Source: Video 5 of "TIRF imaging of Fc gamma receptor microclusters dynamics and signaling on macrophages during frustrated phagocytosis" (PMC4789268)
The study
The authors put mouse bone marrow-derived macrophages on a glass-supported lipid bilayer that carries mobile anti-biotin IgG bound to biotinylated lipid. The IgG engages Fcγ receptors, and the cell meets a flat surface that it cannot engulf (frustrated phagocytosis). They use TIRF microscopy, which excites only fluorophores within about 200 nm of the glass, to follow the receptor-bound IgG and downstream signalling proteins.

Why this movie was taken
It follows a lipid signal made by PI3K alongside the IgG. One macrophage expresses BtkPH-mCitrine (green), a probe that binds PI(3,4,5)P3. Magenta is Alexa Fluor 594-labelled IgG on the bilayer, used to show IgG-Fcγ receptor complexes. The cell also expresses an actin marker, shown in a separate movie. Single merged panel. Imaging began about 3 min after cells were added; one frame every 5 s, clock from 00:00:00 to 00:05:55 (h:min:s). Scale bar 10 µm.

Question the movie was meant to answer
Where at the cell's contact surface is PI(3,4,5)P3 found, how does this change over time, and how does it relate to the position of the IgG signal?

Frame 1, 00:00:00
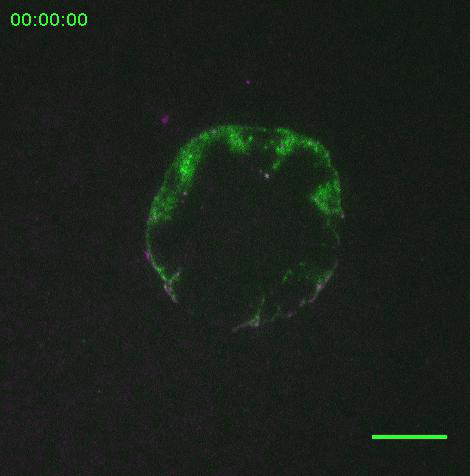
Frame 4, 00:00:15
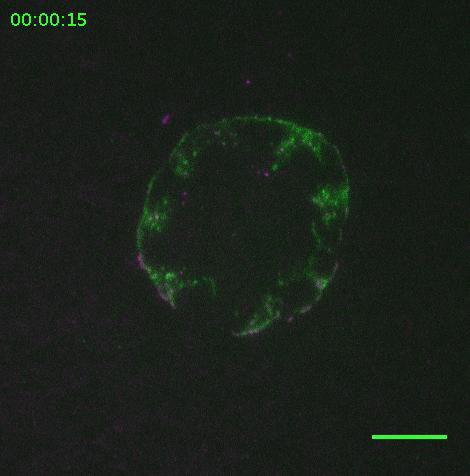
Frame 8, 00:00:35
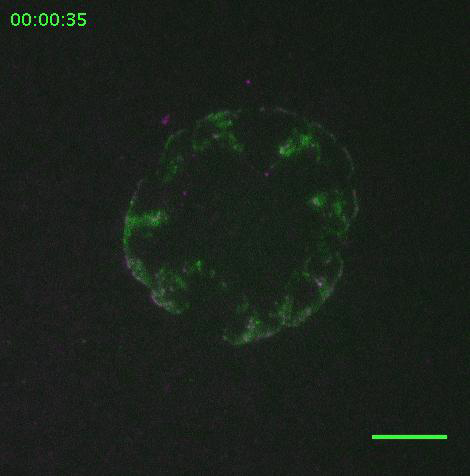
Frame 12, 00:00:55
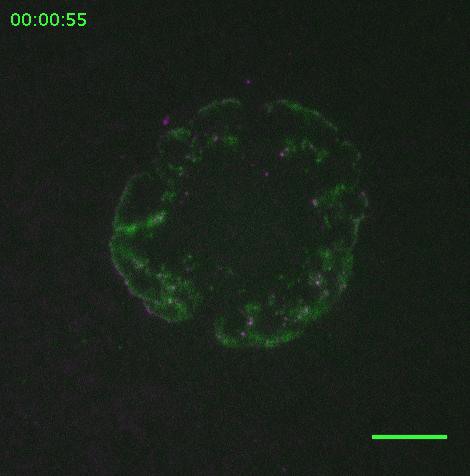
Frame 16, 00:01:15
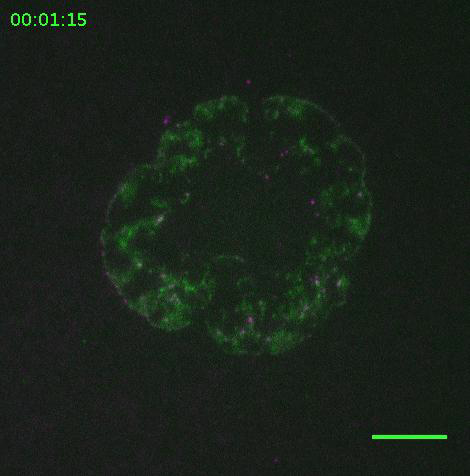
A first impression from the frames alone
IgG aggregate is moved outward by the arriving edge, then drawn inward, opposite to receptor clusters already inside. Seen: the aggregate stays still until the edge reaches it around frames 19-23, moves outward by about 2-3 µm up to about frame 40, pauses, then moves inward by about 4 µm by the end. Puncta within the contact creep inward throughout the outward phase. The spot above the top margin keeps its position as the cell approaches, so drift is unlikely. Inference: the protruding edge may push a large bilayer-bound aggregate, or bind it with an anterograde structure, before receptors couple it to retrograde actin flow. The reversal could mark the moment of coupling, or simply edge retraction.

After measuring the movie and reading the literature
Antibody clump carried out, then back in
In one macrophage, a bright antibody clump lying ahead of the spreading cell stays still until the cell's edge touches it, moves outward about 3 µm beside that edge and then comes back inward, while a second clump in the same cell is simply run over; why they differ is untested.

What decides between pushing, binding and coupling to actin flow would be receptor blockade, a receptor marker or non-binding particles; none is available here. What follows is one clump in one cell, with an imperfect parallel in a second.

The motion is real. A bright IgG clump beyond the upper-left margin is still for 18 frames (SD 0.07 µm), starts to move at frame 22 when the margin reaches it, goes outward 2.95 µm by frame 38 and returns 4.4 µm by the end. Fixed outside spots exclude drift. Meanwhile 107 of 145 clusters move inward; 10 others or more precisely 10 tracks including this one move outward faster than 0.5 µm/min, so outward motion is uncommon but not unique.

The first reader's comparison spot has its own answer. The margin reaches it at about frames 28-30 and passes about 1.3 µm beyond, yet it does not move and later fades. In the Syk movie, one outside spot goes outward about 2.5 µm after contact and its neighbour stays. So 2 of 4 bright spots followed, in two cells, were carried outward. The two in the Syk movie then merge and part again; which piece went inward cannot be told, so the full out-and-back path is seen in 1 of 4.

What carries the clump? In kymographs it draws the outer envelope of actin and PI(3,4,5)P3, and across ten edge definitions it stays within about 1 µm of the local edge through frame 60, going inward while that edge retreats. Being caught at the margin is therefore my favoured reading, at about even odds. Several measurements go against it. Correlation with the local edge is not specific: 14 of 18 sectors around the cell correlate as well (0.79 or more). Outward speeds of clump and edge differ by phase. In frames 60-72 the clump moves inward while the local edge moves outward, which fits release into inward flow. The reader's idea that the turn at frame 38 marks coupling is not supported, because neighbours flowed inward before it and the edge was retreating; later coupling remains open. Receptor binding is inferred throughout.

The source paper, read in full with all four figures, already reports clusters moving out with the leading edge and then inward. Its Fig. 4c seems to show this cell without an evident track on this clump. What remains new is small: a clump present before contact can do the same, and another can be passed by. T-cell work shows outward actin carriage of receptor clusters; edge-bound beads are known to move rearward.

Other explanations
1) Outward drive at the edge, then coupling to retrograde actin flow (first reader; also the paper's model), about 30%. For: frames 60-72, inward motion against an advancing local edge; inward speed similar to sector puncta (median -1.0). Against: nearby puncta already moved inward before the turn, and for frames 38-60 the edge retreats too, so the turn itself does not mark coupling. Coupling late, after about frame 60, is not excluded. 2) Pushing without binding, then passive drift back, about 12%. For: binding was not measured; movie 4 spot P moved about 3 µm before visible contact. Against: this clump was immobile for 18 frames, and the return is directed. 3) Clump lifted off the bilayer and carried on the membrane or a spike, about 7%; compatible with halved IgG signal, not testable. 4) Drift, bleed-through or display artefact, under 1%: fixed spots and separate IgG colour.

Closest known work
Nearest: PMC4789268 (source paper, opened): FcγR-IgG clusters go out with the leading edge, then inward. What is left as new: one clump that existed before contact does this too, and a second one in the same cell is overrun unmoved. PMC12936205 (opened, passages): T-cell receptor clusters carried outward by anterograde actin waves through WASP; different cell, already engaged clusters, with perturbations. PMC5299216 (opened, passages): beads bound at the lamellipodium edge carried rearward by actin flow; no outward carriage. PMC12111861 (opened, passages): review of actin waves in 2D phagocytosis; nothing on such clumps found. PMC9139458 (abstract only): platelet FcγRIIA and capture of opsonized targets.

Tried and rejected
Wrong cell centre (202,205) in checks discarded and redone at (238,222). Nearest-green distance rejected because of bleed-through. Position correlation with the edge rejected as specific evidence after the all-sector control. Automatic out-then-in tracks (11 of 155 of at least 20 frames) not used as a count, because dense linking can swap puncta. Automatic listing of outside spots reached by the edge not used as the denominator: further flagged spots are dim or may belong to the IgG-decorated edge; the 2 of 4 count covers only the bright ones followed by eye and track. The movie 4 Syk edge trace failed in several frames, so contact there is by eye. My earlier statement that the movie 4 spot itself went inward is withdrawn. Movies 1 and 3 not opened: no labelled IgG.

